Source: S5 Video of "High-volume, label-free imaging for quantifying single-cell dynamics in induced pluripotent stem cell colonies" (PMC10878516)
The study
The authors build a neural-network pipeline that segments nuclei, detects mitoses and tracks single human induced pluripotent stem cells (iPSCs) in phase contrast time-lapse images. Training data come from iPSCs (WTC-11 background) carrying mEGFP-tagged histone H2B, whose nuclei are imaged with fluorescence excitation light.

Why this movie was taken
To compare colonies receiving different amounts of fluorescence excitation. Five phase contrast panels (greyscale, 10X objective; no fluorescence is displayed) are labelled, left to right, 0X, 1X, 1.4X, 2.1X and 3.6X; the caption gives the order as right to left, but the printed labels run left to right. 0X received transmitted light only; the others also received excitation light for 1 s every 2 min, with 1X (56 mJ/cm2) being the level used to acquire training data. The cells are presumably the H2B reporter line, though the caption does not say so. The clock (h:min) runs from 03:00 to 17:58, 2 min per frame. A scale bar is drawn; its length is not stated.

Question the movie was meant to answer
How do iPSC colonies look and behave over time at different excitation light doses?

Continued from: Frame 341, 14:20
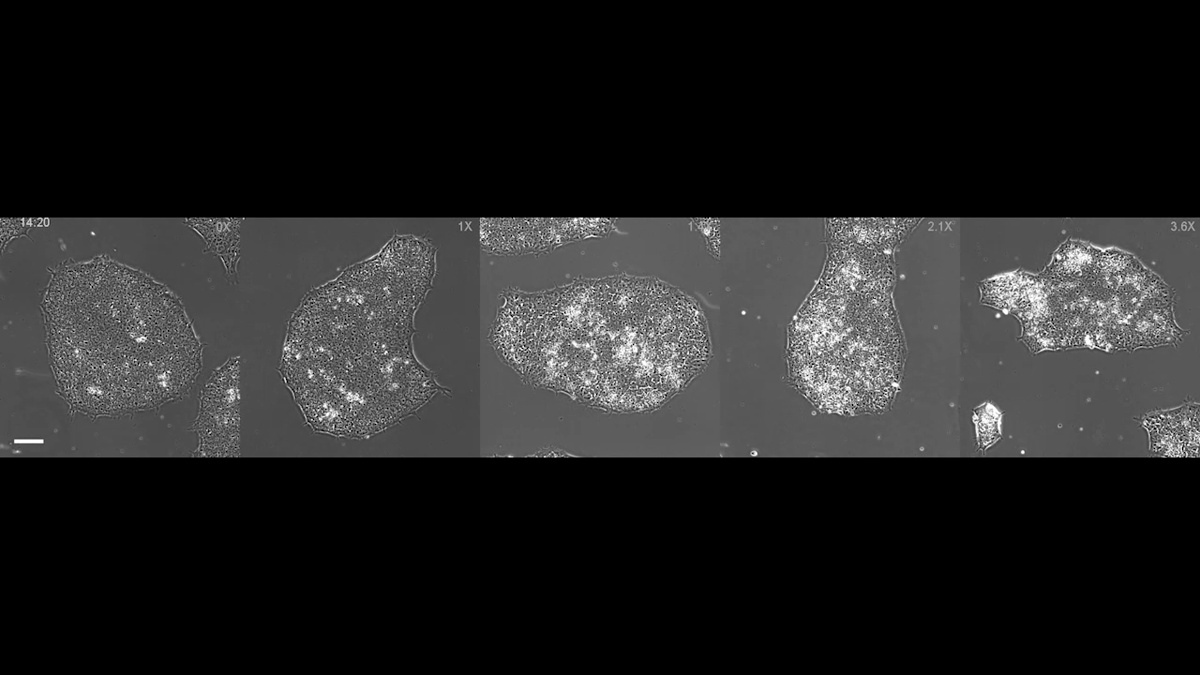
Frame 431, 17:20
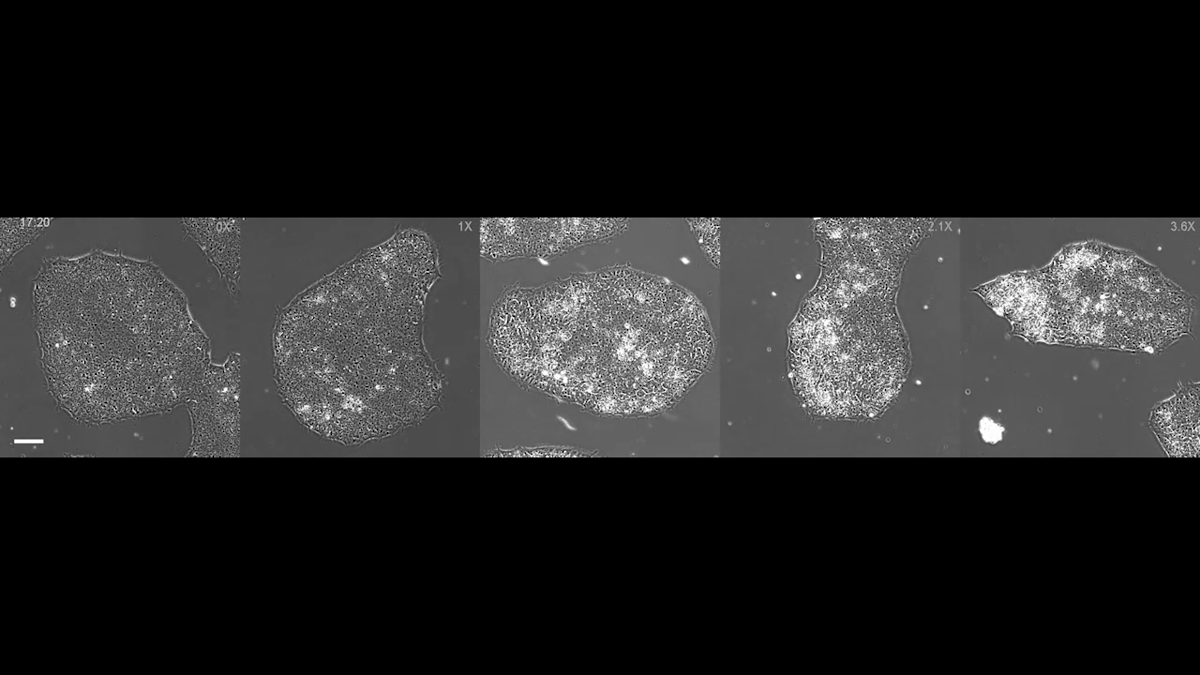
The small isolated 3.6X colony loses its spread form altogether. It keeps its area and pointed anchor sites until about 14:50, then tightens; by 15:54 it is brighter, with one pointed end left, and by 16:04 it is a dense, rounded mass with about half its former footprint. Probably actomyosin tension overcame the last integrin adhesions, so the cells recoiled into a clump. The mass stays nearly in place without respreading through 17:20, so some attachment likely remains. Light damage could weaken adhesion or trigger death. Size and isolation are alternatives: in the study's 36 h movie a small colony also draws up into a bright clump, then flattens again after touching a larger sheet. Phase contrast cannot show whether these cells are dying.

The main 3.6X sheet remains attached, its upper outline smoothing and its piling densest on the left. Contraction at this dose is therefore not uniform.

At 0X, fine processes bridge the right flank and a neighbouring colony by about 15:40, and the slit between them closes by about 16:40, while interior patches stay sparse. The 1X colony broadens and rounds off its outer corner. At 1.4X the patches thin until about 16:00 and then hold near 20%, whereas 2.1X and 3.6X stay near 40%. Piling now rises with dose from 0X to 2.1X, with 2.1X and 3.6X about equal.

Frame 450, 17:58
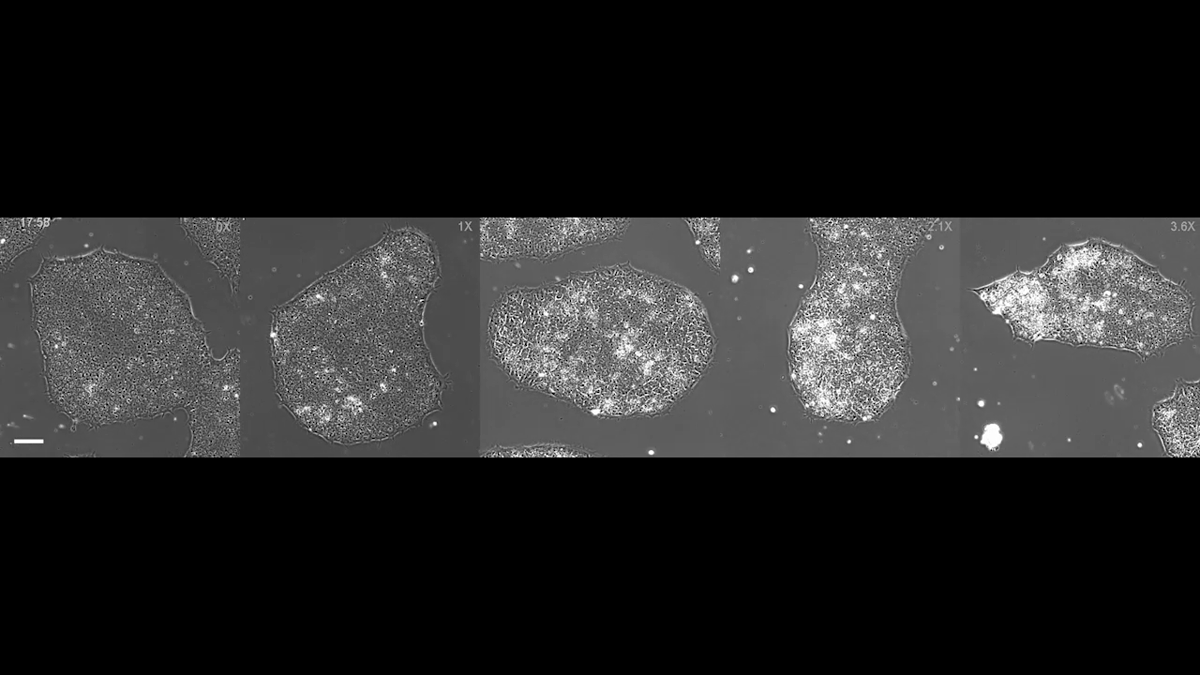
The rim cells are still remaking their adhesions in the last 38 minutes, and the overall contrast between colonies holds. Only at 0X and 1X does this carry the edge clearly outward, by about 4% of the footprint; at the higher doses advance is largely offset by retreat. Even at 3.6X, the main sheet stays attached: its lower margin, nearly straight at 17:20, becomes shallow arcs between pointed corners by 17:58, as expected if actomyosin pulls the edge inward between anchored adhesions. A bright body at its lower right rim, present at 17:24, is gone at 17:26 with no daughters resolved, probably shed. The contracted 3.6X clump shifts and changes outline but does not respread, though phase contrast cannot show whether its cells are alive.

At 1.4X, a lower-rim cell appears rounded by about 17:26 and grows brighter through 17:58, without visible division; prolonged mitosis, early extrusion or death all fit. The central piled patches persist while their edges rearrange.

The 0X colony stays joined to its neighbour with sparse patches, and 1X remains spread. Heavier piling and slower spreading at higher doses, with isolated collapse at 3.6X, are consistent with light stress, but one field per dose with different starting colonies cannot prove it.

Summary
Human iPSCs grow as cohesive sheets: cell junctions hold neighbours together, matrix adhesions pin the rim, and actomyosin probably pulls the edge taut between them. Within the first hour, rims were redrawn to a similar extent in all colonies, including 0X. At 1.4X, most rounded bodies on the lower rim left between 04:14 and 04:16, probably swept off. By 07:10 cells had piled into bright patches, most at 1.4X and 2.1X. Neighbouring colonies fused: 3.6X from about 06:00, 1.4X by 08:40, 2.1X by 10:06 and 0X from about 15:40. From about 10:00 the 3.6X sheet stopped spreading and piled up, while 0X, 1X and 1.4X kept spreading and their patches thinned; 2.1X spread slowly and stayed piled. A small 3.6X colony collapsed into a clump by about 16:04, without respreading by 17:58. Growth presumably combined division, spreading and merging; no individual division was resolved here, but tracked nuclei in a companion movie rose from 3983 to 11358.

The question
The movie answers partly. Every main colony stayed attached and cohesive. Counting absorbed satellites from the start, footprints grew about 2.1-fold at 0X and 1X, 1.7-fold at 1.4X, 1.6–1.7-fold at 2.1X and 1.5-fold at 3.6X. By the end, bright patches covered about 1% of 0X, 5% of 1X, 20% of 1.4X and 40% or more of 2.1X and 3.6X. Secondary colonies in the same fields are only partly visible, but those at 3.6X are also heavily piled and those at 0X flat. The ranking is late: at 07:10, 3.6X had far fewer patches than 1.4X, and the order emerged by about 14:20. This suggests that 1X is tolerated, with a hint of more piling than 0X, and that higher doses bring delayed stress. One field per dose, unequal starts (2.1X began with the most patches), mergers, and unmeasured division and death prevent a firm conclusion. The pattern fits the printed label order, but cannot confirm it.

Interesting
First, at 3.6X the small colony collapsed while the large sheet held (14:50–17:58). Small colonies may be more vulnerable because more of their cells lie at the edge. In the study's 36 h movie a small colony also rounded up, then respread after touching a larger one, so clumping alone does not show light damage; failing to respread could reflect either damage or isolation. Low confidence, from one example; test many sizes per dose with death markers and ROCK inhibition.

Second, at 3.6X the footprint stays almost constant from about 10:10 to 14:40 while bright patches rise from about 17% to 39% of it. Over the same hours 1.4X keeps spreading and its patches thin. Crowding may follow when outward spreading stalls, although merging also brings cells together. Moderate confidence in the sequence, low in the cause; test with division counts, traction measurements and confocal height.

Third, some rim cells stay rounded for an hour or more before they disappear. One at 2.1X is rounded from about 12:20 to beyond 14:20, and bright bodies in the 3.6X cleft last from about 11:40 to 13:06 and vanish within one frame. Strong light lengthened mitosis in another human cell line only from about 20 to 29 minutes (PMC10620154), and abrupt loss without daughters suggests detachment, so extrusion of dying cells is likelier than delayed mitosis. Low to moderate confidence; H2B imaging at low dose with a caspase reporter would separate them, compared with unexposed controls stained at the endpoint.

